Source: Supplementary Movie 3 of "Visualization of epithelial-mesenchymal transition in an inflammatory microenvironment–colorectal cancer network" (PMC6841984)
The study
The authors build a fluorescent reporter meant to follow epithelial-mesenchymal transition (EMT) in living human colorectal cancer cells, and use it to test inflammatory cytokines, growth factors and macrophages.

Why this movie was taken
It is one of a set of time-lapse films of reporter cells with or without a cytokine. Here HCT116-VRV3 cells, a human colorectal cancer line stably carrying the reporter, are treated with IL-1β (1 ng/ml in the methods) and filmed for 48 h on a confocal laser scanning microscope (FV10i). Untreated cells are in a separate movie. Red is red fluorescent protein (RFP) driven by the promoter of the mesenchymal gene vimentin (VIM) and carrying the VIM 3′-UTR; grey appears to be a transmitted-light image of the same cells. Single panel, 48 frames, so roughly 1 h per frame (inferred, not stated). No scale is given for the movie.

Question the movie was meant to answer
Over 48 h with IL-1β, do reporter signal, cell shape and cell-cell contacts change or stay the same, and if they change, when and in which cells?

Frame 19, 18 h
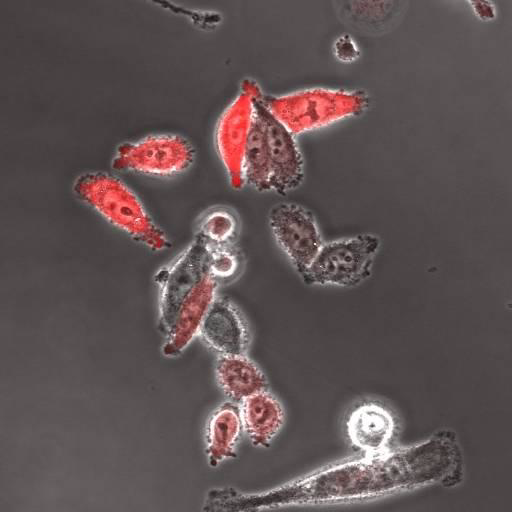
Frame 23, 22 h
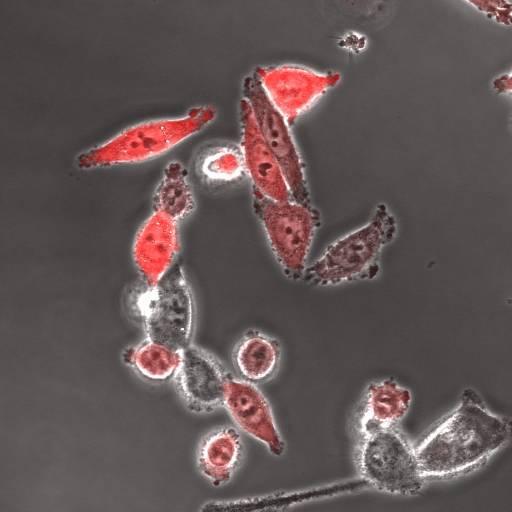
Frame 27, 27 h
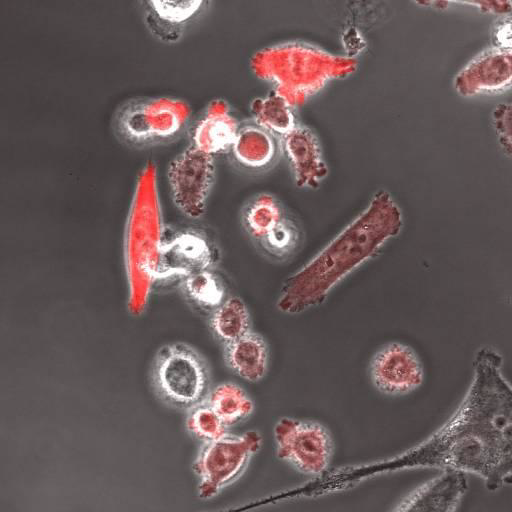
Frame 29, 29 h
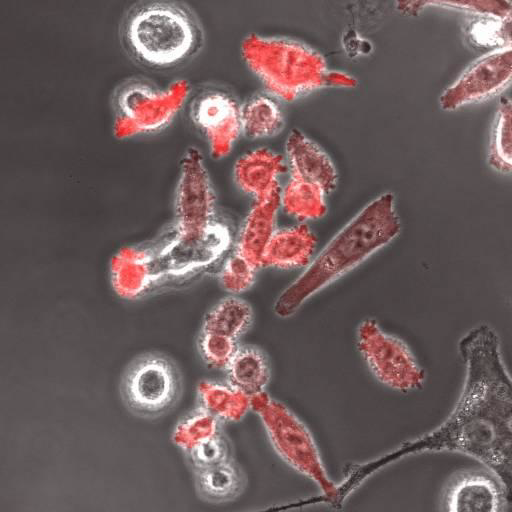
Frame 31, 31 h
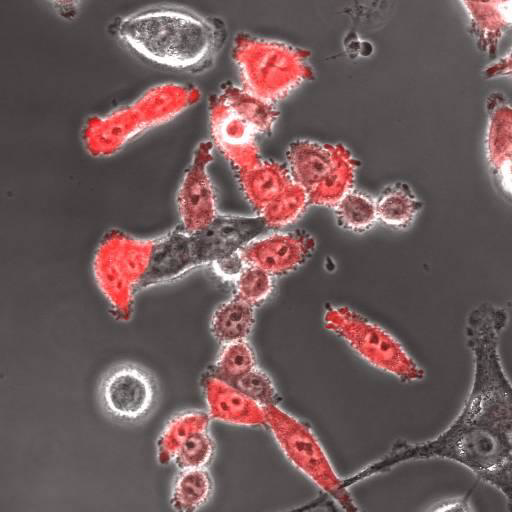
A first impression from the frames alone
One strongly VIM-reporter-positive sister seems to skip division for over 30 h, enlarges, keeps one bar-like nucleolus, and may be the cell that dies. Seen: this cell, probably born at the 3 h division, brightens from 12 to 18 h together with its sister. The sister rounds at 19 h and has two daughters by 21 h. This cell is not seen round or divided in any frame shown up to 39 h, while most neighbours divide once or twice. It grows to several times its neighbours' area. A dark, branched or bar-shaped nucleolar mass recurs in its nucleus from about 17 h to 37-39 h, which works as a natural fingerprint. A tall bright cell with a similar bar is present at 43 h, and one of two bright cells there collapses at 46 h and fragments into RFP-containing bodies by 48 h. Known: enlarged, non-dividing cells with one large fused nucleolus are typical of senescent-like or endoreplicating states. Inference: matched reporter induction in sisters can be followed by opposite cell-cycle fates, so high output may accompany arrest in some cells although it does not cause it in most. Identity through the crowded 39-43 h period is uncertain.

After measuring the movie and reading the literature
One bright cell never divides, enlarges, then dies
In one film of cytokine-treated colon cancer cells, one of two sister cells divided after about 16 hours while the other stayed undivided for about 41 hours, roughly doubled in spread area, and then blebbed and broke up.

This is one cell of one sister pair in one movie, and no test of cause (DNA content, p21 or CDK2 sensor, senescence stain, caspase, treated against untreated lineages) can be run on the films.

What is seen: the mother rounds at frame 4 and two daughters follow. Both become strongly positive for the vimentin reporter, the sister somewhat ahead (151 against 122 at frame 19). The sister rounds at frame 20 and is two cells at 21, a cycle of about 16 hours; three other cycles read by eye are about 15-17 hours. The subject shows no rounding or division in any hourly frame from 9 to 45: about 36 hours directly, about 41 from its inferred birth. In frames 5-8 it lies over a neighbour, which is the weaker link.

The first reader doubted identity at 39-43 hours. Consecutive frames mostly settle it: the cell retracts into the group between frames 40 and 41, and a transverse nucleolar bar, faint at 41-44, accompanies it to the flask-shaped cell at frame 45. That cell blebs at 46 and is in pieces by 47-48. The tall neighbour has one round nucleolus and is a different cell.

Two descriptions need trimming. Area rises from about 1,900-2,000 to 4,200 pixels, with a dip at frames 20-25, against 1,900-2,900 in five other positive cells; a faint cell of 4,565 pixels still divided. The nucleolus is branched, then bar-like from about frame 28, with two dark nuclear lobes at times, so a single fused nucleolus is not proven. Reporter level after frame 20 is partly clipped.

Strong reporter signal is not sufficient for arrest: three comparably bright cells divided. Whether it contributes here is untested, as are senescence and polyploidy. The best explanation is sporadic arrest in one sister followed by apoptosis-like death. Sister splits are documented in undisturbed cells through inherited damage and p21 (PMC5364389), and non-dividing or polyploid outcomes under replication stress (PMC12176655). What is left as new is only one example in this reporter line.

None of the five other movies gave a clean repeat, but their cells were not tracked; the untreated colony is dense and dim, and the TNF-a giant enters already large. IL-1b dependence cannot be judged.

The source paper does not discuss this. Figure 2a shows this field with the cell unmarked at 24 hours; text searches found nothing on cell fate. Supplementary Figure 4 was read as a legend only. It is a well-tracked single case of familiar behaviour.

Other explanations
(a) Endoreplication or G2 arrest giving a polyploid cell, about 25%: enlargement, irregular large nucleolus and late death fit; no DNA content, and no rounding or slippage seen at 1 h sampling. (b) Tracking error, about 8%: frames 5-8 (daughter over a neighbour) and 40-41 (large move) are weak; if both fail, frames 9-40 (31 h) still hold. (c) RFP load or laser toxicity as a contributor, about 10%: the cell is bright, but at least 3 equally bright cells divide; equality after frame 20 is limited by clipping. (d) Spreading of an isolated edge cell explains part of the area, not the lack of mitosis; the faint 4565 px cell divided. (e) Prolonged mitosis with the bar as a metaphase plate, under 2%: the cell is flat and the bar lasts over 10 h. (f) IL-1b causing arrest in a subset: untested. Contributing causes overlap.

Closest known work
Nearest opened: PMC5364389 (passages): live p21 and PCNA imaging; in undisturbed cells one or both sisters can arrest after mitosis because of inherited S-phase damage. Same sister split; differs in using non-transformed cells, a measured cause and no EMT reporter. PMC12176655 (opened, passages): replication stress makes sisters diverge, some cells not dividing over 55 h, and several routes to polyploidy; different cells and trigger. Left as new: only one example in a VIM-reporter HCT116 lineage under IL-1b with enlargement and death. Openings only: PMC10406903 (IL-1b and docetaxel-induced polyploid giant lung cancer cells), PMC8523995 (arsenic-induced polyploid giant HCT116 cells), PMC3576347 (TNF-a EMT in HCT116).

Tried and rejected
Looked for a missed mitosis in every hourly frame 9-45: none. Flask cell or tall neighbour at 44-45: nucleolar shape and path favour the flask cell. 'Several times neighbours' area': reduced to about 1.5-2.2 times. 'Matched' induction: weakened, sister 151 against 122 at f19. Automatic nucleolus measurement: too noisy for a growth curve, by eye only. Outlines at f39-44 merged with neighbours, dropped. Nuclear area not reliably measurable, so ploidy not estimated. A possible failed division in movie 6 frames 21-24 was too crowded to score. Reporter level after f20 is clipped and not interpreted.

